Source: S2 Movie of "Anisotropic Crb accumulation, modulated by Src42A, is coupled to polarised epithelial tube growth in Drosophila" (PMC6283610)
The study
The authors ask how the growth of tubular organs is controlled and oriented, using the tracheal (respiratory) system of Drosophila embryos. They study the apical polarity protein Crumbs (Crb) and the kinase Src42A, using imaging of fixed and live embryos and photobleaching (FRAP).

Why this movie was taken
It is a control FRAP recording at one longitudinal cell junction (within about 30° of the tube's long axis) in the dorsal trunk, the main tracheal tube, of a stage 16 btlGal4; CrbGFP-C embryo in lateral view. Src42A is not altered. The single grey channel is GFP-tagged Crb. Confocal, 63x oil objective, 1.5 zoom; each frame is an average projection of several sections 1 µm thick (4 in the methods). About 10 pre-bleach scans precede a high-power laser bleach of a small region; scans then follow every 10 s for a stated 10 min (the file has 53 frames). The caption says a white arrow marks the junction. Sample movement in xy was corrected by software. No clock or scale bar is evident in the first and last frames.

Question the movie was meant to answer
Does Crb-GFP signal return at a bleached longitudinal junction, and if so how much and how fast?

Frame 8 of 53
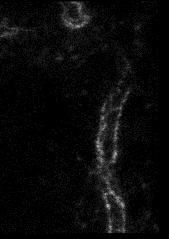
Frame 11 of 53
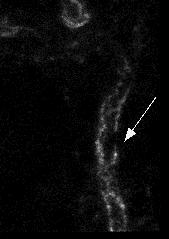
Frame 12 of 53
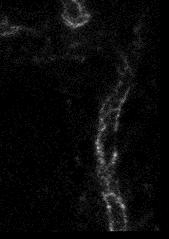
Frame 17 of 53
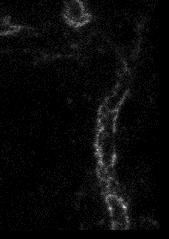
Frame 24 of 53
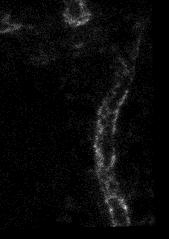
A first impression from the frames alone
Crumbs signal beside the junction begins to return before the junctional line does. Seen: the bleach dims the diffuse signal inside the cell outline as well as the line. That diffuse signal climbs within about the first minute, while the line is still nearly empty, and then levels off as the line starts to rise. Known: separate fast and slower Rab11 recycling routes have been proposed for this tissue, serving mainly the lumen-facing membrane and the subapical region. Inference: Crumbs on the free apical face is less tethered or is recycled faster. Diffusion across the apical face, or out-of-focus light, could look the same.

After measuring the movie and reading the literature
Faint Crumbs returns before the junction line
In two of four bleached fly airway tubes, faint Crumbs signal beside a cell junction regained a larger share of its lost brightness within one to two minutes than the bright junction line did, but the other two tubes do not show it clearly and the cause cannot be told.

The tests that would settle the cause (single sections, a face-only bleach, a membrane marker, more junctions) cannot be run on these movies. What follows concerns timing in four single junctions.

In the stage 16 trachea, Crumbs is bright along junctions (the subapical region) and faint over the face of the cell that lines the lumen. The bleach in the main movie dimmed both. As a share of what was lost, the face came back first. It fell from about 25 to 8-10 grey levels and regained about 7 in 60 s, while unbleached face windows aligned to the line fell slightly. A fit gives 66% recovery of the face step against 10% of the line's area by frames 17-18. The lead to frame 26 survives every one of 71 mask settings.

Several measurements weaken this. In grey levels the line gained as much as the face, 6.5 against 5.5, so 'the line is still nearly empty' is partly a matter of scale. The fitted face step drops again to about 32% at frames 19-21. Unbleached interiors brighten in frames 19-26, and by the end the corrected face is below the line. Moving the face mask to unbleached places gave an equal or larger gain in 20-33% of positions, although those places include moving lines.

Across movies the corrected lead is steady in 2 of 4 junctions. S5 (Src42A-DN, transverse) is the cleanest: its unbleached control is flat and sham windows rarely match it (2-5%). S3 (control, transverse) leads briefly at frames 16-18, then not. S4 (Src42A-DN, longitudinal) leads at frames 14-15 and not at 16-18. Since main is a control and S5 is not, nothing can be said about genotype or junction direction.

The simplest reading is a faint layer that refills quickly over the patch and a bright line that exchanges slowly, but movie-wide brightening and spill from neighbours remain serious rivals. Each frame averages four 1 µm sections, so the faint signal need not be free apical membrane. Diffusion and recycling are not separated, and faster recycling at the face is untested.

The source paper plots junction recovery only, in Figs 1 and 2 and S2. The nearest earlier paper defines the two pools in this tissue and links Rab11 mainly to the subapical one. Crumbs recovery is published in other fly epithelia. Eight searches of titles and abstracts found no face-versus-junction comparison. A loosely held pool that exchanges faster than an anchored one would be an ordinary kind of result.

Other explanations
1. Movie-wide brightening or focus change, with noise in a dim, small mask (about 35%). For: unbleached interiors rise in main (3.8-4.7 in frames 19-26), S3 and S4; sham gains as large in 20-33% (main), 13-39% (S3), 9-30% (S4). A small additive rise inflates the dim face fraction most. Against: S5 control is flat (-0.7 to +0.2 median) and sham windows reach its gain in only 2-5%; main's line-aligned windows fell in the first 60 s.
2. Spill or movement of unbleached neighbours (about 15%). For: rows 131-134 next to the unbleached border rise most (16.5 to 27.7), rows 147-149 do not rise, and the opposite junction's inner edge shifts 3 px inward. Against: mid-patch rows 139-142 rise 7.7 to 16.2; the opposite junction's peak fell 95 to 81. An uneven fill from the border would also suit lateral diffusion.
3. Faster endosomal return of free-apical Crb (Rab4/Retromer) than subapical Crb (Rab11) (about 5% as sole cause): fits earlier genetics; not separable from diffusion here.
4. Reversible GFP dark state: unlikely, because it should return signal in proportion to loss; the fractions differ in main and S5 (inference).

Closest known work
Nearest: PMC5517075 (opened at passages): same tissue; free-apical and subapical Crb pools, Rab11 needed particularly for the subapical one, Rab4/Retromer short loop proposed. It infers routing from localisation and genetics; no recovery comparison in the passages read. What is left as new: a direct face-versus-line recovery difference, seen here in 2 of 4 junctions.
PMC6703713 (opened at FRAP passages): Crb::GFP FRAP in photoreceptors (about 40% mobile) and follicle cells (up to 60%), t1/2 about 40 s; no face-versus-junction comparison there.
PMC6283610 (source, opened): junction FRAP only.
PMC3605435 (opened at passages): two-component FRAP of other membrane proteins, also in crb mutants.
PMC7090908, PMC6333334, PMC5711895: opened, no match for the FRAP terms searched.
PMC2763285: seen in search only.

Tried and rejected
A fixed-column ridge measure made the line look flat over frames 11-18; the line shifts about 1 px, so it was replaced by a free-position fit. A first automatic face mask included pixels outside the tube; replaced by inner masks, then varied over 65-81 settings per movie. An earlier wording, equal absolute gains in three of the four movies, was narrowed: with masks varied, near-equal gains hold at frames 16-18 in main and S5; in S3 the line gains somewhat more (1.4 against 1.0) and in S4 much more. Filling from the edges by row was too noisy to decide. Registration found no shift in the other movies at the frames printed.

